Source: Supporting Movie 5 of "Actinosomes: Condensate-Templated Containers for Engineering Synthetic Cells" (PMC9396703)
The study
The authors make cell-sized synthetic containers, called actinosomes, from purified parts. Droplets of polylysine and nucleotides (ATP and GTP) are coated with rabbit muscle actin, then given a buffer with magnesium and potassium chloride. The authors test what these containers can be used for. No living cells are present.

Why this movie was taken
It is the test of the containers as bioreactors. A cell-free translation machinery (rabbit reticulocyte lysate) and capped, tailed mRNA encoding EGFP were added to the starting mixture before the droplets formed. The sample was held at 29 °C and filmed by epifluorescence in one field. Green is the GFP channel; red is most likely fluorescently labelled actin, though the movie's caption does not say so. The printed clock runs from 0 to 6900 s, about 60 s per frame over 116 frames; in the matching figure, time zero is about 5 min after the reaction started. Scale bar 3 µm. A control without mRNA was filmed separately.

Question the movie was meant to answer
Does the GFP-channel signal change over time in this sample, and if so, when and where relative to the containers?

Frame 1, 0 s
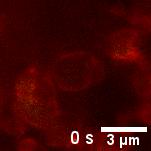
Each actinosome begins as a droplet in which positively charged polylysine condenses with ATP and GTP, and actin gathers at its surface. In the authors' system, magnesium and potassium chloride favour actin polymerisation while salt and nucleotide loss weaken the droplet, leaving a polylysine-actin shell around a lumen. Here the starting mixture also held reticulocyte lysate, which supplies ribosomes, tRNAs and translation factors, and EGFP mRNA whose cap and tail promote initiation. The test is whether this machinery still works after encapsulation. EGFP must be translated, folded and oxidised to form its chromophore, so fluorescence should lag synthesis by minutes to tens of minutes.

The shells already exist at this point: the central container, roughly 2.5–3 µm across, shows the presumed actin label as a thin, uneven rim around a dimmer lumen. Its neighbours are brighter and less clearly hollow, perhaps because they are thicker, clustered or out of focus. The central lumen has almost no GFP-channel signal. Faint speckle overlies the brightest neighbouring material, on both sides of the central shell. About 5 min into the reaction, that is more likely lysate autofluorescence or bleed-through than mature EGFP, though one frame cannot decide. I take it as the baseline; the actin rim alone cannot show whether ribosomes and mRNA are inside.

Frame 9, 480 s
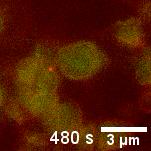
The containers now carry a GFP-channel signal, consistent with encapsulated ribosomes translating the mRNA and the first EGFP maturing. The central lumen has only faint speckle at 60 s, is dimly filled at 120 s and clearly filled at 180 s, then gains about another third by 480 s. Neighbouring containers brighten in the same window. The spaces between them read as empty, but they lie below the display floor, so a faint signal there would not show. In the central container the signal is strongest relative to actin in the lumen, which argues against simple bleed-through from the shell. A small actin-rich lobe on its side away from the cluster, set off by a stretch of rim, carries signal too.

Polylysine probably concentrates the negatively charged ribosomes and mRNA; product made outside and then taken up would look similar. In other lysine-rich droplets, bacterial ribosomes are taken up but EGFP is barely enriched (PMC10393115). The step is abrupt for EGFP: even superfolder GFP, a fast variant, matures with a half-time near 7 min in yeast (PMC8938947). The actin rim stays distinct, so a focus change is a poor explanation, but containers of different starting brightness rise by similar amounts, which a field-wide intensity change could also give. Lysate autofluorescence also remains possible, so the no-mRNA control matters.

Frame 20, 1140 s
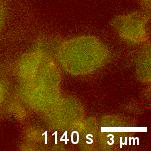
The containers keep gaining GFP-channel signal, as expected if ribosomes are still translating and EGFP made earlier is now maturing. Most of the gain comes between 600 and 780 s, in the central lumen and the adjoining cluster together; from then to 1140 s the changes are about as large as the frame-to-frame flicker. The lumen ends about a third brighter than at 480 s. A pause this early could mean that translation is slowing, but uneven exposure could also produce it.

The central lumen now glows almost evenly, falling by only about a fifth toward its rim. That fits a mobile product, since even slowed diffusion would mix a protein across 3 µm within seconds, so the pattern cannot show where translation occurs. The large gap beside the container first shows a trace of GFP-channel signal from about 720 s, but stays far dimmer than the lumen, so the signal is concentrated inside.

The presumed actin signal rises by about the same amount in lumen and gap, which points to a growing haze rather than actin recruitment. The actin-rich speck beside the central container shows no clear GFP-channel gain of its own. Part of the container brightening may also be haze rather than new EGFP.

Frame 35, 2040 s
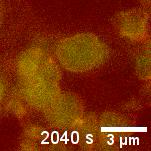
The containers have stopped gaining GFP-channel signal, so this movie gives no sign that EGFP is still accumulating. The main change is a single drop of about a tenth between 1200 and 1260 s, by a similar amount in every container and in the hazy margin beside the cluster. After it the signal is flat to 2040 s. Separate containers cannot lose the same amount of protein within one minute, so this is a change in light or detection rather than EGFP loss. The pause itself is real: reticulocyte lysates often translate for an hour or more, so exhaustion would be early. ATP-polylysine droplets nearly abolished expression in a bacterial lysate, which its authors explain by polylysine binding nucleotides (PMC10393115); polylysine binding ribosomes or mRNA, or ATP and GTP chelating magnesium, could also slow synthesis here. Bleaching could hide continued production.

The presumed actin signal rises meanwhile, by the same amount in the gap as on the containers, which suggests haze or an intensity drift rather than actin recruitment. Because the GFP channel does not follow it, bleed-through from actin is a poor explanation for the lumen signal. A second actin-rich speck is emerging at the lower end of the cluster. The containers keep their size and arrangement, and the gap shows no GFP-channel gain, so there is no visible rupture or leak, although slow escape would be diluted below detection.

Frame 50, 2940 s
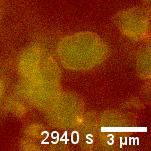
The containers brighten again in the GFP channel, the central lumen by about a sixth, but their surroundings brighten with them, so the gain does not show renewed translation inside. The rise begins around 2200 s and is gradual. The hazy margin beside the cluster gains about as much as the lumen, and the darker gap also lifts off the display floor. The lumen's excess over the gap changes by only a few percent, so any net EGFP gain inside is small. EGFP building up in the solution, where it adds light to lumen and gap alike in epifluorescence, would fit, and so would the haze that keeps raising the presumed actin signal everywhere.

The excess inside is therefore kept. An actin mesh should probably be too open to hold a protein only a few nanometres wide, so a dense polylysine-actin shell or binding to polylysine is more likely, although EGFP is barely enriched in another lysine-rich droplet (PMC10393115).

The central actin rim stays around a lumen richer in GFP-channel signal and becomes slightly clearer. The speck at the lower end of the cluster strengthens, mostly by about 2500 s with large flicker, while the speck beside the central container fades. Opposite changes in two specks suggest a slow focus drift more than actin compaction.

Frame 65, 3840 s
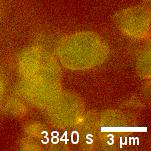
The containers jump in GFP-channel signal, but this is not translation resuming. The rise comes almost entirely between 3300 and 3360 s, by a tenth or so in the central lumen, and the neighbouring gap rises by nearly the same absolute amount in the same minute. Ribosomes in separate shells have no reason to speed up within one minute, and even if they did the gap would not brighten equally, so the light or its detection changed across the field. The higher level then persists to 3840 s in the central lumen and the cluster alike, with only slow drift. The lumen's excess over the gap barely changes, so EGFP inside is neither clearly made nor clearly lost, and retention of the excess continues.

The presumed actin signal shows no matching jump, so the step belongs to the GFP channel alone and is not a focus change of the shells. The actin-rich speck at the lower end of the cluster flickers in sharpness, blurred at 3240 and 3600 s and sharp by 3840 s, with no lasting compaction. The central shell stays closed and keeps its size. Its corner away from the cluster is the actin-rich side lobe seen since the first minutes, so the shell is not newly deformed.

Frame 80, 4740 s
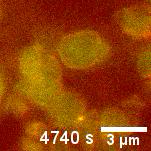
The containers lose a little GFP-channel signal in another field-wide step, so nothing here reports a change in EGFP synthesis. Between 4260 and 4320 s the central lumen, the cluster and the neighbouring gap all fall by similar absolute amounts, and they stay near the new level to 4740 s apart from a one-frame rise at 4500 s. The gap falling with the containers rules out leakage from the shells as the cause. Spent energy supply or trapped ribosomes and mRNA could have ended synthesis, but this dip is not evidence for it.

The central shell stays closed, with a presumed actin rim around a lumen richer in GFP-channel signal. The lumen's excess over the gap is unchanged within flicker, so the contents are retained. The lower container remains dimmer than the cluster it touches and shows a thin actin rim toward the gap; their lumens are probably separate, although differing thickness would give the same contrast in epifluorescence. The actin-rich speck at its edge keeps both its actin and its GFP-channel signal.

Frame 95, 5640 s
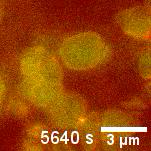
The containers brighten slowly in the GFP channel, the central lumen by several percent, but the neighbouring gap creeps up by about the same absolute amount. The lumen's excess over the gap therefore holds within flicker, and the contents neither grow nor leak measurably. EGFP made during the earlier rise has had over an hour to mature, so a maturation lag can no longer easily explain the lack of a net gain. Translation inside has probably become slow or stopped, unless bleaching or escape offsets it. Continued synthesis in the solution could feed the shared rise, but so could haze, since the presumed actin signal drifts up everywhere as well. EGFP is a stable protein, so a steady excess needs little resupply if the shells retain it.

The lower container shows a presumed actin rim on its gap-facing side, around a more GFP-rich interior. This supports my earlier guess that it has its own lumen. The actin-rich speck stays at its edge while varying in sharpness, so it is probably an aggregate attached to the shell. The touching containers show no sign of fusing, and the central shell stays closed, consistent with a solid-like shell rather than a liquid droplet surface.

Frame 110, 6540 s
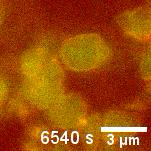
The containers keep a steady excess of GFP-channel signal over the neighbouring gap, so their contents show no measurable net change nearly two hours into filming. Containers and gap rise together by a small, similar amount between 6060 and 6120 s, peak within a minute, then settle slightly higher. As before, a simultaneous rise of separate shells and the space between them reports the light or its detection rather than translation. Continued retention of a stable protein such as EGFP would explain the steady excess with little new synthesis, although slow translation offset by bleaching or escape remains possible.

The lower container looks less distinct from the cluster at 6540 s, but only in this last frame, and it does not brighten beyond flicker. The actin-rich speck at its edge loses GFP-channel contrast at the same time, so noise or a small focus shift is more likely than fusion of the two lumens. The central shell stays closed, with its actin-rich side lobe still set off from the main lumen by a stretch of rim, as expected of a solid-like polylysine-actin wall.

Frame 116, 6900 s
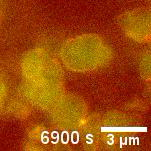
The containers end the movie with the same GFP-channel excess over the gap, so no late burst of EGFP synthesis appears. The central lumen and the gap both change only within flicker to 6900 s. From 6600 s the lower container is again distinct from the cluster, with a presumed actin rim toward the gap, so the blurring at 6540 s was passing and the two lumens remain separate.

Over the whole movie, the GFP-channel signal rises inside the containers within about 13 minutes. Its raw brightness later steps and drifts to a level above that early peak, but the gap moves with it, and the central lumen's excess over the gap stays within about a tenth. The upper container of the cluster is an exception, gaining roughly a fifth over the gap, but its presumed actin signal also grows, so thickness or focus may explain it. Early translation followed by retention of a stable EGFP fits, with synthesis inside probably slowed by trapped ribosomes or mRNA, bound nucleotides or magnesium, or spent energy supply. The early rise is fast for EGFP maturation, however, and this movie alone cannot exclude uptake of product made outside, lysate autofluorescence or a field-wide intensity change; the no-mRNA control bears on the autofluorescence.

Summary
Actinosomes form when polylysine condenses with ATP and GTP, actin coats the droplets, and magnesium and potassium chloride favour a polylysine-actin shell around a lumen. Here lysate and EGFP mRNA were present before the droplets formed, so ribosomes could be trapped and translate inside.

At 0 s the central shell already has a presumed actin rim and an almost GFP-free lumen. GFP-channel signal fills this lumen between 60 and 180 s, and neighbouring containers brighten with it. It keeps rising, with a second gain at 600-780 s. Raw brightness then changes mostly across the whole field: a drop at 1200-1260 s, a slow rise from about 2200 s, a jump at 3300-3360 s, a drop at 4260-4320 s and a small step up at 6060-6120 s. Once the gap is bright enough to follow, it shares these later changes, and the central lumen's excess over it stays within about a tenth from 780 s to 6900 s.

The presumed actin signal rises in containers and gaps alike, probably through haze or intensity drift. The shells stay closed, keep their size and show no sign of fusing. Early translation followed by retention of stable EGFP fits best, with later synthesis inside slow, stopped or offset by bleaching or escape.

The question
Yes, the GFP-channel signal changes: it rises early and inside the containers. The 0 s frame shows almost none in the central lumen; the 180 and 780 s frames close the two main gains, and 1140 s shows the lumen filled. The 3840, 5640 and 6900 s frames are brighter still, but the neighbouring gap has brightened by a similar amount, so they show a steady excess rather than continued synthesis inside.

The movie answers when and where fairly well, but only partly shows that the signal is newly made EGFP. The first rise is fast for chromophore maturation and similar in size in every container, and the gap then lies below the display floor, so a field-wide change cannot be excluded. Lysate autofluorescence and uptake of outside product remain possible; the no-mRNA control addresses mainly the first.

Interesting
1. The containers' excess signal stops growing within about 13 minutes. Polylysine may trap ribosomes, mRNA or nucleotides, or nucleotides may chelate magnesium, ending synthesis early; ATP-polylysine droplets nearly abolished expression in a bacterial lysate (PMC10393115). I am fairly confident of the timing, much less of the cause. Adding cycloheximide at different times, with reduced illumination, a reference dye and a bulk reaction alongside, would separate stopped synthesis from bleaching and intensity drift.

2. The lumens stay richer in GFP-channel signal than the gap for nearly two hours, even as the gap itself brightens. A dense shell may block escape, or polylysine may bind acidic EGFP, although EGFP is barely enriched in another lysine-rich droplet (PMC10393115). The gap's gain may be haze or EGFP in solution. Enrichment is clear; its mechanism is a guess. Photobleaching a whole container would test exchange, bleaching part of a lumen would test mobility, and adding purified EGFP outside would test uptake.

3. The touching containers apparently keep separate lumens, and the central shell carries a small actin-rich side lobe, set off by a stretch of rim, that persists from the first minutes to the end. This suggests a solid-like wall that neither rounds up nor merges. I am moderately sure of the separation and unsure whether the lobe is a bud of the shell or a small attached neighbour. Confocal stacks, micropipette aspiration and latrunculin treatment would test the wall and actin's part in it.

